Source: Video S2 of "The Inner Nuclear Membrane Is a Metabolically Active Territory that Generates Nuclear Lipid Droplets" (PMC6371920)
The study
The authors use genetically encoded lipid sensors in living budding yeast (S. cerevisiae) to ask which lipids are present at the inner nuclear membrane and whether lipid metabolism takes place there.

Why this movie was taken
It follows living cds1-ts cells over time after a temperature shift. Cds1 converts phosphatidic acid (PA) to CDP-DAG for phospholipid synthesis; in this temperature-sensitive mutant it is inactivated at 37°C, which is expected to channel PA towards lipid storage. Cells express a PA sensor (Opi1 Q2 domain) carrying a nuclear localization sequence and mCherry (apparently the red channel). BODIPY 493/503 (apparently green) stains the neutral lipids of lipid droplets. Overlap looks yellow. Cells were grown at 23°C, then moved to a 37°C microscope chamber. Imaging began after 40 min at 37°C, one image every 20 min, for a stated 3 h. Single merged panel; scale bar 2 µm.

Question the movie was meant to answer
After Cds1 inactivation, do the distributions of the nuclear PA sensor and of BODIPY-stained lipid change, and if so when, where and how do they relate to each other?

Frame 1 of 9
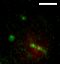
In this yeast cell, the nuclear envelope is continuous with the ER, and phosphatidic acid (PA) sits at a metabolic fork. Cds1 converts it to CDP-DAG for membrane phospholipids, while the phosphatase Pah1 converts it to diacylglycerol, which acyltransferases such as Dga1 and Lro1 turn into triacylglycerol for lipid droplets. Inactivating Cds1 at 37°C should back PA up and push it towards storage; in other work, repressing CDS1 raised triacylglycerol and gave oversized droplets (PMC3145623). The sensor's Q2 domain binds PA, and its localization sequence imports it into the nucleus, so it should sample PA on the inner nuclear membrane; unbound sensor stays in the nucleoplasm. The test is whether PA and neutral lipid appear together there.

After 40 min at 37°C, the sensor gives only a faint glow that fades outward over about 1 µm with no nuclear edge. The nucleus therefore probably lies above or below this section, and the missing rim says little about how much sensor is membrane-bound. The cell already stores neutral lipid: BODIPY marks two separate droplets away from the sensor and a short, sharp row of droplets within the sensor glow. That row probably lies on the nuclear envelope or adjoining ER, above or below the nucleus, so its overlap with sensor does not show PA on droplets. No pre-shift frame exists, so Cds1 loss may already have begun to act.

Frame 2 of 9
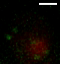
After about 60 min at 37°C, the cell still gives no sign that PA recruits the sensor, but the nucleus is too blurred for this to count as low PA. The mCherry signal fills a somewhat more compact, roughly round area that is probably the nucleus, almost as dim as before, and its edge still fades over about 0.8 µm. A thin rim could be hidden in that blur, so the sensor may be nucleoplasmic, membrane-bound or both. The slight gain in signal is not evidence of PA build-up.

The bright row of droplets has gone, leaving dimmer BODIPY patches around the edge of the sensor area. These fit droplets on the nuclear envelope or adjoining ER, and suggest the row was not a fixed intranuclear structure. The two droplets away from the nucleus are also dimmer. Because all droplets faded together, a shift in the section or droplet movement is likelier than net lipolysis, though the frames cannot exclude it. Neither sensor recruitment nor increased storage is visible yet.

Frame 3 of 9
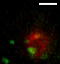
At about 80 min at 37°C, sensor concentrated at places along the nuclear edge becomes visible for the first time, suggesting that PA is holding some of it on the inner nuclear membrane. Its mCherry signal is about twice as strong in total and no longer even: an arc along one side ends in a small bright focus, a weaker band lies opposite, and the centre is dimmer. PA backing up behind inactive Cds1 would explain this. The nucleus has also come closer to focus, with an edge that is sharper but still soft, so the enrichment may have begun earlier unseen, and one frame does not establish stable binding.

Weak BODIPY signal overlaps part of that focus, so PA and neutral lipid may be meeting there. The brightest neutral lipid, however, is a droplet cluster elsewhere on the nuclear edge with no matching sensor enrichment. It probably lies on the cytoplasmic side, where the imported sensor cannot reach it. The cluster could reflect new storage or droplets that moved into focus. Droplets away from the nucleus persist without sensor.

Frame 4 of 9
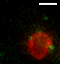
PA now appears to hold the sensor around much of the inner nuclear membrane, strengthening the partial recruitment seen 20 min earlier. At about 100 min at 37°C, mCherry outlines a rounded nucleus with a nearly continuous but uneven rim, brightest in two patches on opposite sides. The rim is on average about 1.3 times as bright as the centre, and freely diffusing protein would not concentrate at the edge like this, so membrane binding is likely, probably because PA is no longer consumed by Cds1. The interior still carries signal, so much of the sensor remains unbound or lies on membrane above or below focus. A better-centred focal plane probably sharpens the outline too.

Neutral lipid has not risen in parallel. The large BODIPY cluster is gone from view, leaving a small droplet at the rim near one sensor patch and a weaker one near the other. These probably sit on the cytoplasmic side, with little overlap. A faint BODIPY patch remains at the rim about where the mixed focus lay, but the sensor is no longer enriched there, and a weak BODIPY haze crosses part of the nucleus, perhaps droplets or ER out of focus. Stable PA-rich droplets in the nucleus are not yet evident.

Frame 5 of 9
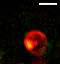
Neutral lipid and PA now come together in one large structure at the nuclear edge, the first strong sign of a nuclear lipid droplet. By about 120 min at 37°C, mCherry has concentrated into a bright mass about 1 µm across. BODIPY fills its core, about 0.6 µm wide, with sensor all around. Imported sensor should reach only surfaces facing the nucleoplasm, so this droplet probably buds inward from the inner nuclear membrane, with PA in its monolayer. Dye bleed-through is unlikely, because an adjoining lobe that projects inward is about as rich in sensor yet lacks BODIPY; it may be folded inner membrane or a droplet with little neutral lipid.

The rim is sharper, especially along one arc, and the interior darker, which fits more sensor being membrane-bound, although better focus contributes. BODIPY outside the nucleus is faint, but one optical section cannot tell whether those droplets were used up or simply left focus. A cytoplasmic droplet pressed against a membrane fold remains possible. A dimmer sensor-positive body has also appeared just beyond this nucleus, cut off by the field edge. It could be the nucleus of a neighbouring cell or bud.

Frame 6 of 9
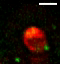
The PA-rich domain now spans one whole side of the nucleus, suggesting that sensor-binding membrane has spread or been rearranged beyond the single droplet seen earlier. By about 140 min at 37°C, mCherry forms a cap nearly 2 µm wide that reaches about 1 µm into the nucleus, too deep for a flat rim alone. Folded inner membrane, clustered droplets or envelope seen obliquely could each produce it. Two weaker BODIPY patches within the cap replace the single bright core, so neutral lipid still accompanies PA. The droplet may have divided or moved, or the nucleus may have rotated, but a 20 min gap cannot tell these apart.

Two distinct droplets, one touching the nuclear edge, carry BODIPY without sensor, as expected for cytoplasmic droplets that the imported sensor cannot reach. The cell therefore still has stored lipid outside the nucleus as well as in the PA-rich cap. The remaining rim is faint apart from one small patch opposite the cap, so sensor binding is strongly uneven.

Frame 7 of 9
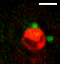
The PA-rich domain persists and reaches deeper into the nucleus, so it is a lasting reorganisation rather than a brief cluster. By about 160 min at 37°C, the mCherry cap extends roughly 1.5 µm inward, while a second sensor-rich body, about 0.7 µm across, lies at the nuclear edge beyond a dark gap. The remaining nucleoplasm stays dim, as expected if membrane holds much of the sensor. The second body could be newly formed, detached from the cap or rotated into focus.

Neutral lipid remains in the cap but is spread thinly, with weak BODIPY over most of it, two faint maxima and no bright core. The amount in view is close to that of 20 min earlier, so the cap shows dispersal or a different section, not clear loss. The second body shows no BODIPY although it is nearly as rich in sensor, so sensor-rich structures are not all lipid-filled droplets; folded or stacked inner membrane probably contributes, though neutral lipid may be out of focus. Two bright BODIPY droplets lie outside the nucleus without sensor, one against the cap's outer face. That contact suggests storage on both sides of the envelope, but its blur may add BODIPY to the cap, and it does not show lipid transfer.

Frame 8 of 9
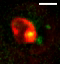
Neutral lipid is again concentrated inside the PA-rich domain, which supports a nuclear lipid droplet. By about 180 min at 37°C, the broad cap has given way to a sensor-rich mass about 1.2 µm across that bulges into the nucleus, with a bright BODIPY core roughly 0.6 µm wide surrounded by mCherry. This repeats the arrangement at 120 min, as expected if sensor binds PA in the monolayer of a droplet continuous with the inner nuclear membrane. The core could be newly filled, or a droplet already present that has come into focus.

The mass joins a thickened sensor band along the nuclear edge, which carries a weak BODIPY patch of its own, while a smaller sensor patch on the opposite side lacks BODIPY, so PA-rich membrane without detectable storage lipid persists. The nucleus has shifted by more than 1 µm, and its lower part, with one edge of the mass, ends abruptly along a straight line. That cut probably comes from the cell moving during the scan, so the nucleus's shape and the full size of the mass cannot be read here, and rotation could explain much of the rearrangement. Outside the nucleus, two dimmer droplets remain sensor-free, one beside the mass.

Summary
Yeast Cds1 draws phosphatidic acid (PA) into phospholipid synthesis. When Cds1 fails, PA should build up and feed triacylglycerol storage through diacylglycerol. The imported Q2 sensor reports PA that is accessible from inside the nucleus.

At 40–60 min at 37°C the sensor was faint and the nucleus out of focus, while BODIPY-stained droplets lay both near the nucleus and away from it. Local sensor enrichment was visible at about 80 min and an uneven rim at about 100 min, consistent with recruitment to the inner nuclear membrane. By 120 min a mass about 1 µm across held a BODIPY core surrounded by sensor, probably a nuclear lipid droplet. At 140–160 min the sensor formed a broad cap with weaker, more spread BODIPY, and at 180 min a bright BODIPY core again lay inside a sensor-rich mass. Sensor-free, presumably cytoplasmic droplets were seen repeatedly. Nuclear movement and focus changes prevent us from tracking one droplet or measuring total storage. The last frame of the file repeats the 180 min image.

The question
Partly. Both distributions change. The sensor is locally enriched (frame 3), then forms a rim (frame 4) and large domains at the nuclear edge (frames 5–8). Frames 1–2 are too blurred to prove that it began unbound, but the companion movie of a second cell supports this: its sharply focused nucleus is evenly filled in its first two images and has a rim in the third. BODIPY, first seen in droplets without matching sensor enrichment, joins the sensor clearly in frames 5 and 8 and weakly in frames 6–7. A hint of overlap in frame 3 lost its sensor enrichment in frame 4. Visible sensor recruitment therefore precedes clear co-localisation, as in the companion cell, which fits PA-coated nuclear droplets. Other yeast work likewise treats this sensor as nucleoplasmic when inner-membrane PA is low, and as marking first the inner membrane and then nuclear droplets (PMC8480995). The movie does not show net lipid gain, lipid conversion or droplet topology. With one cell and no pre-shift frame, 37°C CDS1 control or PA-binding mutant, it cannot establish that Cds1 loss is the cause.

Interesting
1. Some sensor-rich structures lack detectable BODIPY: the inward lobe in frame 5, the second body in frame 7 and the patch opposite the droplet in frame 8. They may be folded inner membrane, or droplets before filling. I am fairly sure of the mismatch, unsure of its cause. Correlative electron tomography and a PA-binding-dead sensor would test this.

2. Sensor enrichment is strongly one-sided (frames 5–8). PA may be made or retained in a particular envelope region, or one droplet may simply capture most of the sensor. One candidate is the inner membrane beside the nucleolus, where Lro1 can make triacylglycerol (PMC6859503). The asymmetry is clear, the explanation a guess. Nucleolar and membrane markers with fast z-stacks would help.

3. A sensor-free droplet lies beside the sensor-rich mass in frame 8, resembling the contact in frame 7. Paired sites could store lipid on both faces of the envelope, but chance proximity is possible, so confidence is low. Testing could combine 3D contact frequency against randomised positions, seipin imaging and a cytoplasmic PA sensor.

